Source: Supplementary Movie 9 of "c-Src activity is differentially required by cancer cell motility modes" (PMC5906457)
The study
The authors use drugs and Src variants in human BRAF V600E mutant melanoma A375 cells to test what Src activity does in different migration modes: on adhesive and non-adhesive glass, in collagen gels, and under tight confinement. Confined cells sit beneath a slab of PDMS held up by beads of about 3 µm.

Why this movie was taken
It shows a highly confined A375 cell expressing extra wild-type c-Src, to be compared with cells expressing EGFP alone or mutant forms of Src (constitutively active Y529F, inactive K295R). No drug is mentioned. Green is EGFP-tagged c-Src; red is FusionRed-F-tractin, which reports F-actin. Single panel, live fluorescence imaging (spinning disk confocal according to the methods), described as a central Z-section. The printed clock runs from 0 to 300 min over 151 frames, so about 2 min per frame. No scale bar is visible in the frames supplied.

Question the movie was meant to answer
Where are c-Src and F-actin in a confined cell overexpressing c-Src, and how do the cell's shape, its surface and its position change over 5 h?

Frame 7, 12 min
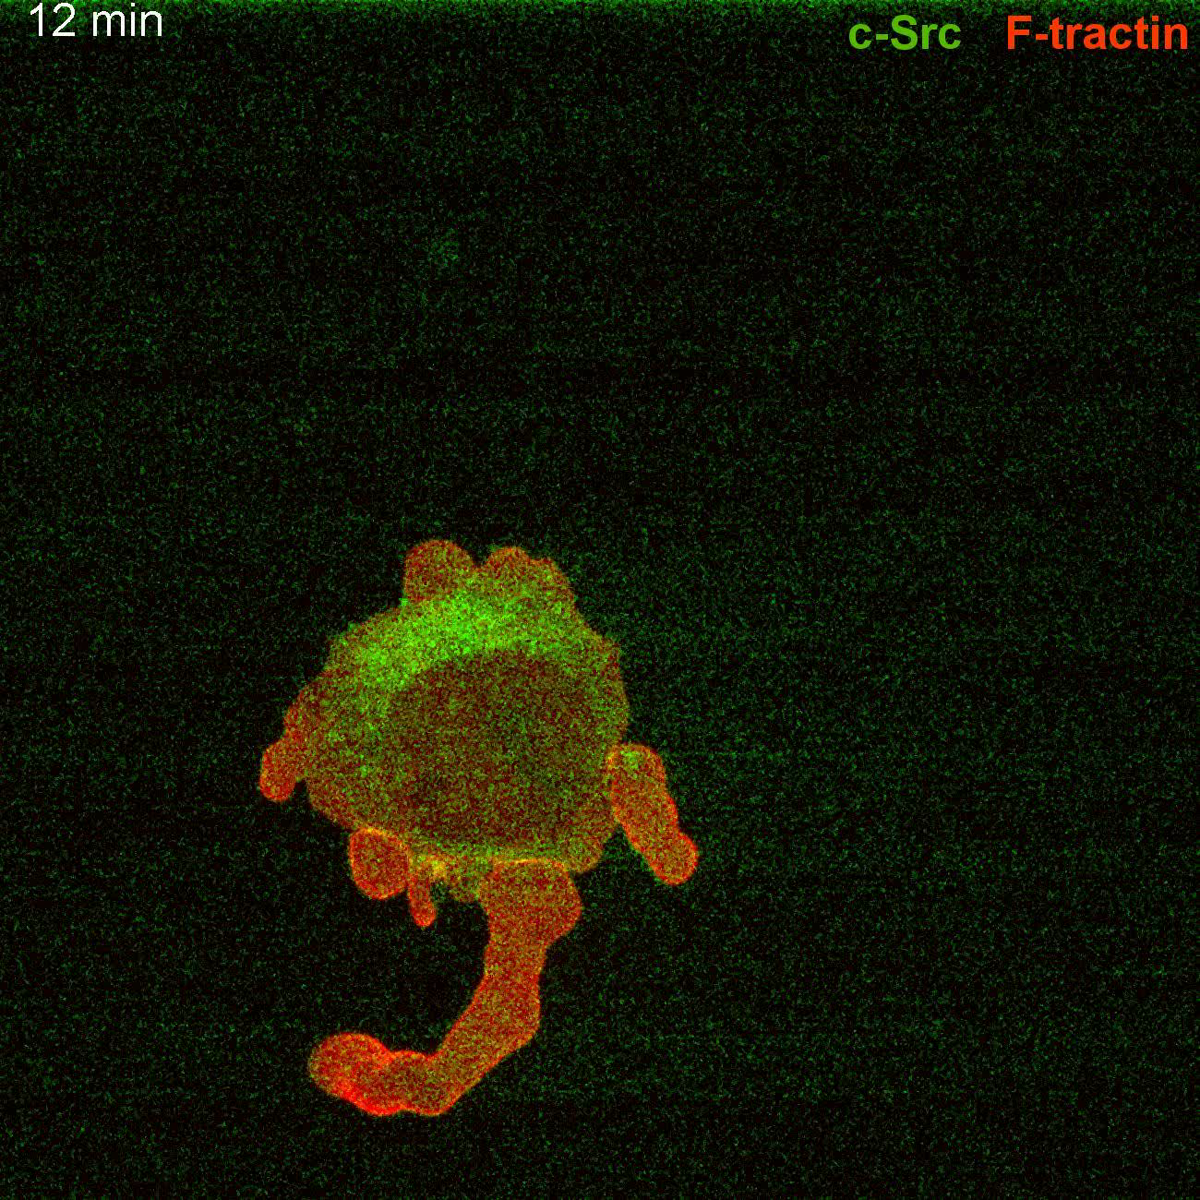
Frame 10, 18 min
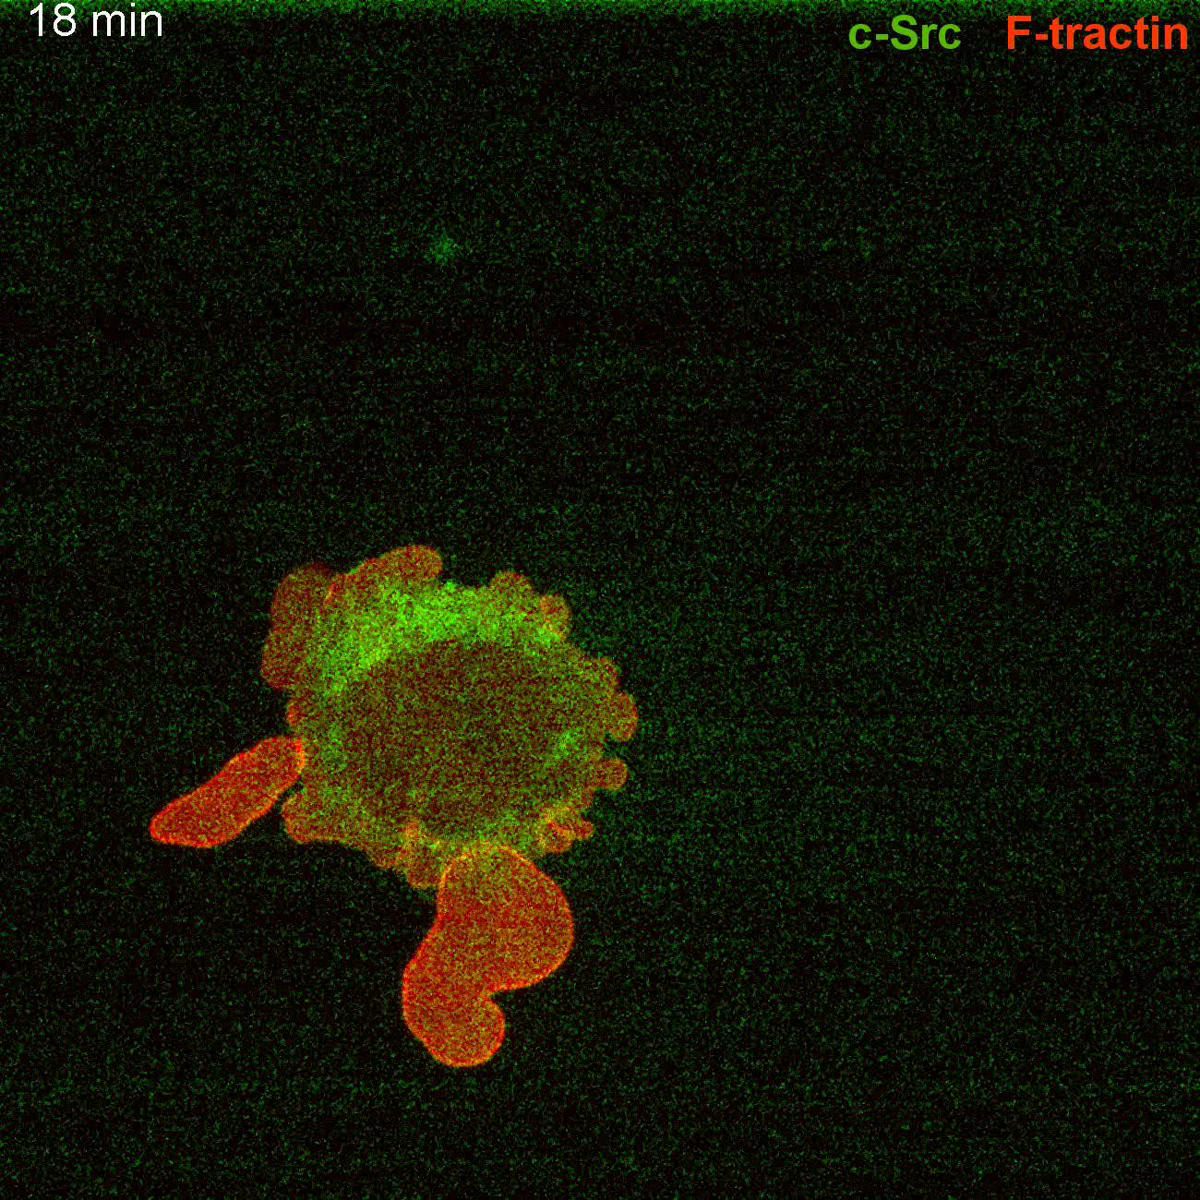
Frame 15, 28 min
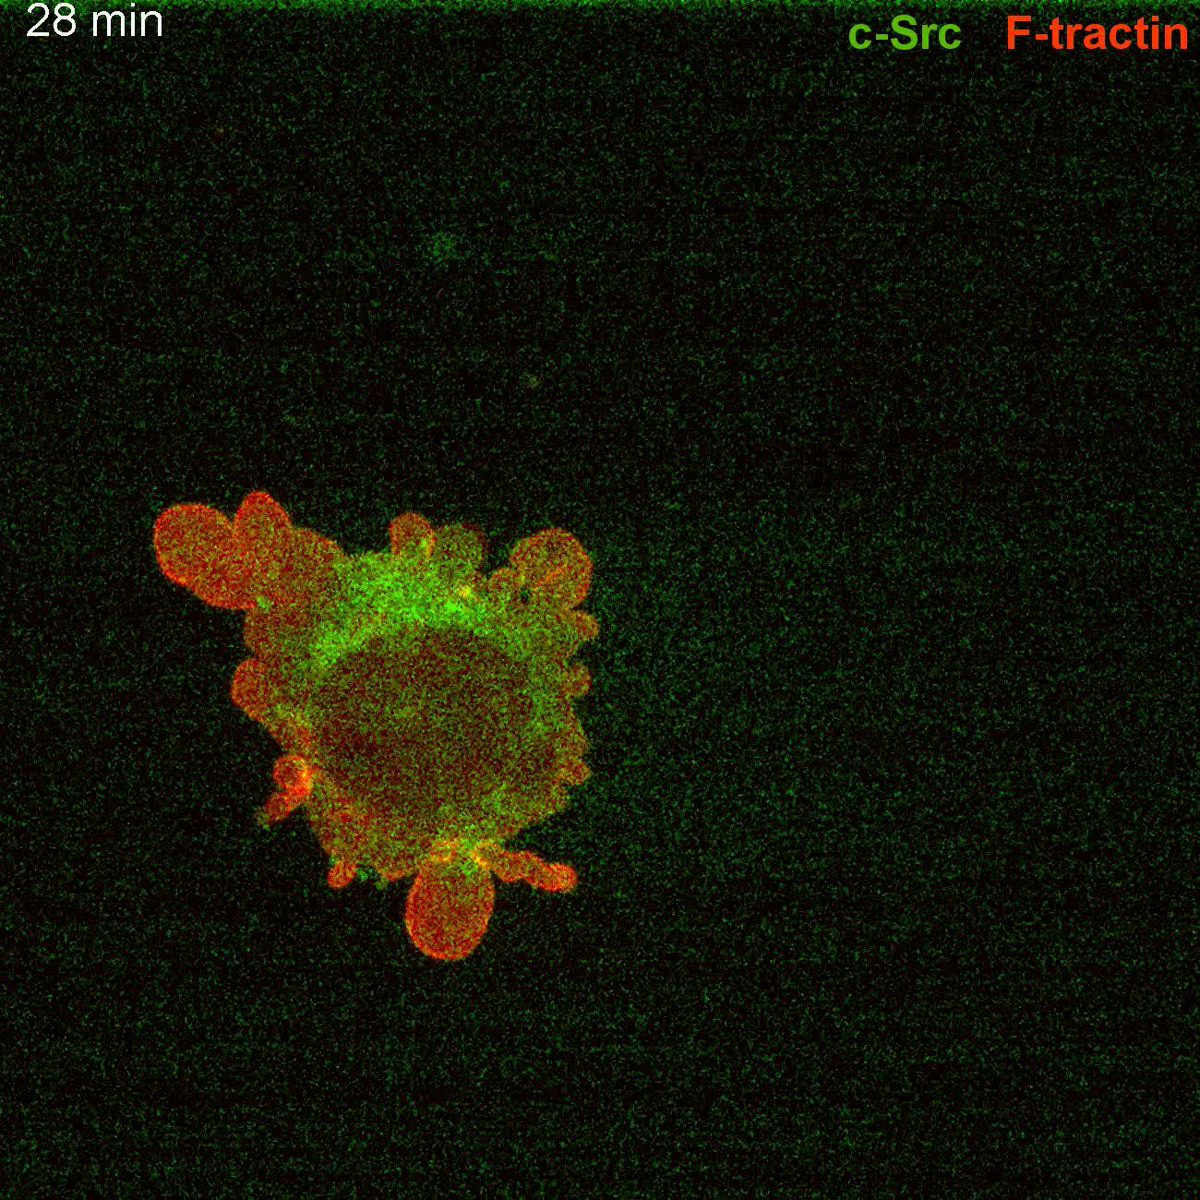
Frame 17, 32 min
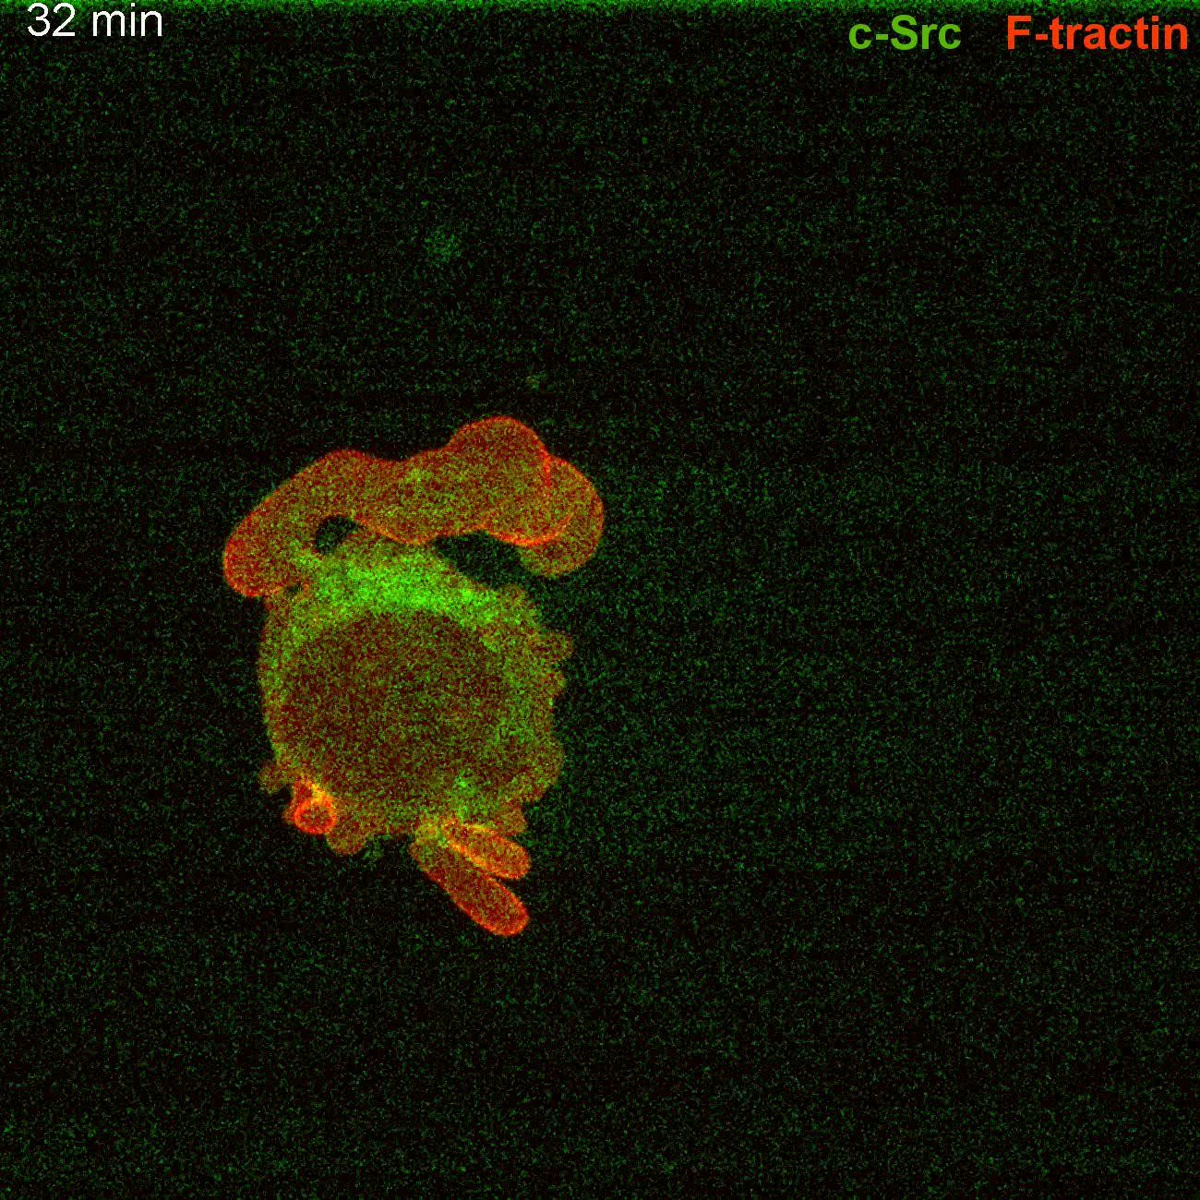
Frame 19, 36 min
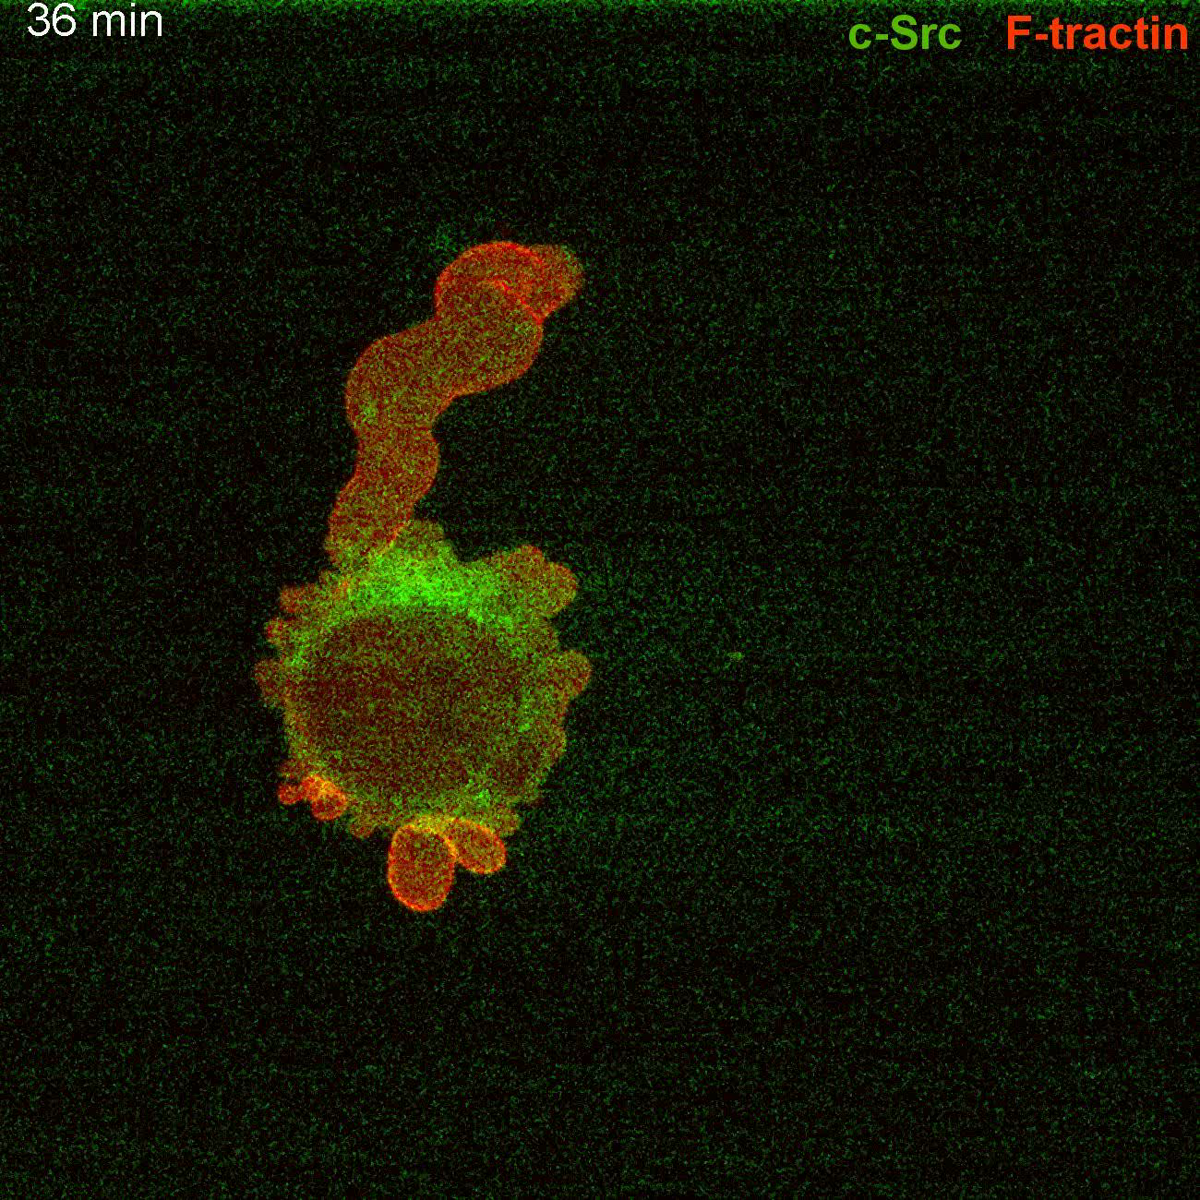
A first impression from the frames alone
Tubes carry dense F-actin at the tip, the reverse of the leader-bleb cortex gradient. Seen: F-tractin is repeatedly densest in the distal lobe or folded tip (12, 36, 48, 66, 84, 138, 162, 204 min) while the shaft is fainter. Fainter terminal lobes beyond an arc appear only briefly. Bleaching dims the whole cell, so it does not explain a brighter tip. Known from other work: migrating A375 leader blebs have less actin at the tip (PMC4522647). Inference: a tip that keeps rebuilding cortex could stall or reverse rearward cortical flow and contract on itself. The tube would then grow and fold without towing the body. This is a more specific explanation for poor travel than neck width. Folded or stacked membrane at a curled tip could mimic enrichment.

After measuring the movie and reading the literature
Actin band behind bleb tip: known structure
The long bulges of this squeezed cancer cell often carry a bright actin band just behind their tip; weaker or rarer bands of the same kind occur in cells without extra Src, including one moving fast, so the band does not explain poor travel.

What could not be tested comes first. The proposed mechanism needs cortical flow on a scale of seconds and myosin at the tip of the same cell; Movie 9 offers neither. Every count below is of frames from one cell per condition.

A melanoma cell squeezed under PMDS-type confinement (a PDMS slab) and given extra c-Src grows long, writhing blebs. F-tractin is indeed bright near their ends: the distal peak exceeds 1.2 times the shaft in 51 of 70 tubes (median 1.32). But it lies about a tenth of the length behind the tip, and the cap beyond it is near shaft level (1.06). The whole distal third averages only 1.11. Consecutive frames show bright arcs with dimmer round caps ahead of them. c-Src fluorescence is lower at the actin peak in 63 of 70, so folded membrane is not the main cause. After frame 104 the band exceeds 1.2 in only 12 of 47, with bleaching.

The same kind of band appears in two of three other F-tractin cells: EGFP before migration (8/29 frames) and RLC without added Src (20/67), but not active Src (0/36). The EGFP cell has it in 5 of 6 frames while moving fast, though in 0 of 5 frames just before; cell thickness explains part of it there. So controls show the band less often and more weakly. I infer stepwise blebbing, with an arc left behind each new cap and bundles forming behind the tip.

The towing explanation is not supported. The fast EGFP cell carries the band. In the RLC movie myosin is low at the actin peak (0.88 of shaft) and raised at the neck (1.15). Evidence leaning the other way is weak: step size versus band rho -0.22, p 0.065, about zero over longer windows, and faster net travel late in the movie when the band has faded. The paper finds c-Src barely changes the migratory fraction, although non-persistent movement rises.

The paper already reports parallel actin fibres near leader bleb tips in c-Src cells and marks them in Fig 5a. Untreated (Fig 4a) and CK-666 cells (Fig 7a, Supplementary Fig 4) show distal bands too. It plots no tip-to-neck density in what I opened. The nearest other paper places formin bundles just behind the bleb tip; an earlier one reports a dim tip with the most aligned bundles distally. The "reversal" is largely a local band compared with whole-bleb averages.

What is left as new is small: the band was stronger in this one c-Src cell than in one EGFP and one RLC cell.

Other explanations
1. First reader: rebuilt tip cortex stalls or reverses rearward flow, so the tube cannot tow the body. Needed tests: actin-speckle flow at seconds and myosin at the tip, neither possible in Movie 9. For: within f7-103 body step vs band rho -0.22, p 0.065 (+/-1 frame); net travel is faster after f104 when the band is weak (1.91 body radii in 47 frames vs 2.04 in 96), although median steps are similar (0.068 vs 0.059); whole-movie rho -0.18 to -0.26, confounded by bleaching and trend. Against: rho -0.06 and -0.09 over +/-3 and +/-5 frames; fast S8 shows the band in 5/6 frames; in S11 RLC at the actin peak is 0.88 of shaft and 1.15 at the neck (medians, n=67); c-Src barely lowers the migratory fraction. Probability 0.06.
2. Folded membrane or thick tip. For: curled tips at f41, f45; in S8 f42-47 EGFP is 0.95-1.18 at the peak, so thickness accounts for part there and all of it in f42-43. Against: green 0.83 in Movie 9; bands in straight tips. Main cause 0.07.
3. Bleaching, saturation or display: within-frame ratio, little clipping. 0.02.
4. Wild-type Src strengthens the band. For: 51/70 vs 8/29 and 20/67. Against: one cell per condition, different expression, tube width and plane (S8 is ventral); Y529F goes the other way (0/36). About 0.15; can coexist with the main explanation.

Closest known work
Nearest: PMC13364714 (passages read): "formin-based actin bundles form just proximal to the bleb tip", dense actin and myosin II at the bleb rear. Same: band position. Differs: no Src comparison seen.

PMC4522647 (passages read): A375 leader blebs, actin reduced at the tip and highest at the neck over 20% regions; bundles most aligned distally; tip-to-neck flow; myosin nearly absent distally. Same: distal bundles, dim tip. Differs: here the local density peak is subterminal.

PMC8253594 (passages read): tip-to-neck flow; ADF/cofilin loss gives long-necked blebs that fail to retract, with actin at the neck, not the tip.

PMC4328143 (passages read): zebrafish stable blebs, front-depleted cortex, retrograde flow.

PMC5906457 (source, read in part): shows the structure in c-Src cells but does not quantify it.

Left as new: only that the band was stronger in this one c-Src cell than in one EGFP and one RLC cell.

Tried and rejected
- First profile blended dim cap and rim with the band: tip/shaft near 1.
- A check returned no output; rerun in a check.
- Automatic S8 values from f38 on in a check are discarded, because body and bleb were swapped. Remeasured in a check with the round rear body as seed. Those show no band above 1.2 at f37-41 (0/5; f37 is dim at the tip, 0.72), which counts against a constant band in controls.
- S11 part of a check crashed; rerun in a check. Some S11 tubes touch neighbouring cells and one frame has an unusable green ratio (47), so medians only.
- Mann-Whitney p values between movies are not used: frames are not independent.
- Speed-band correlations are weak and trend-confounded.
- Movie S12 was not opened (RLC, no F-tractin).

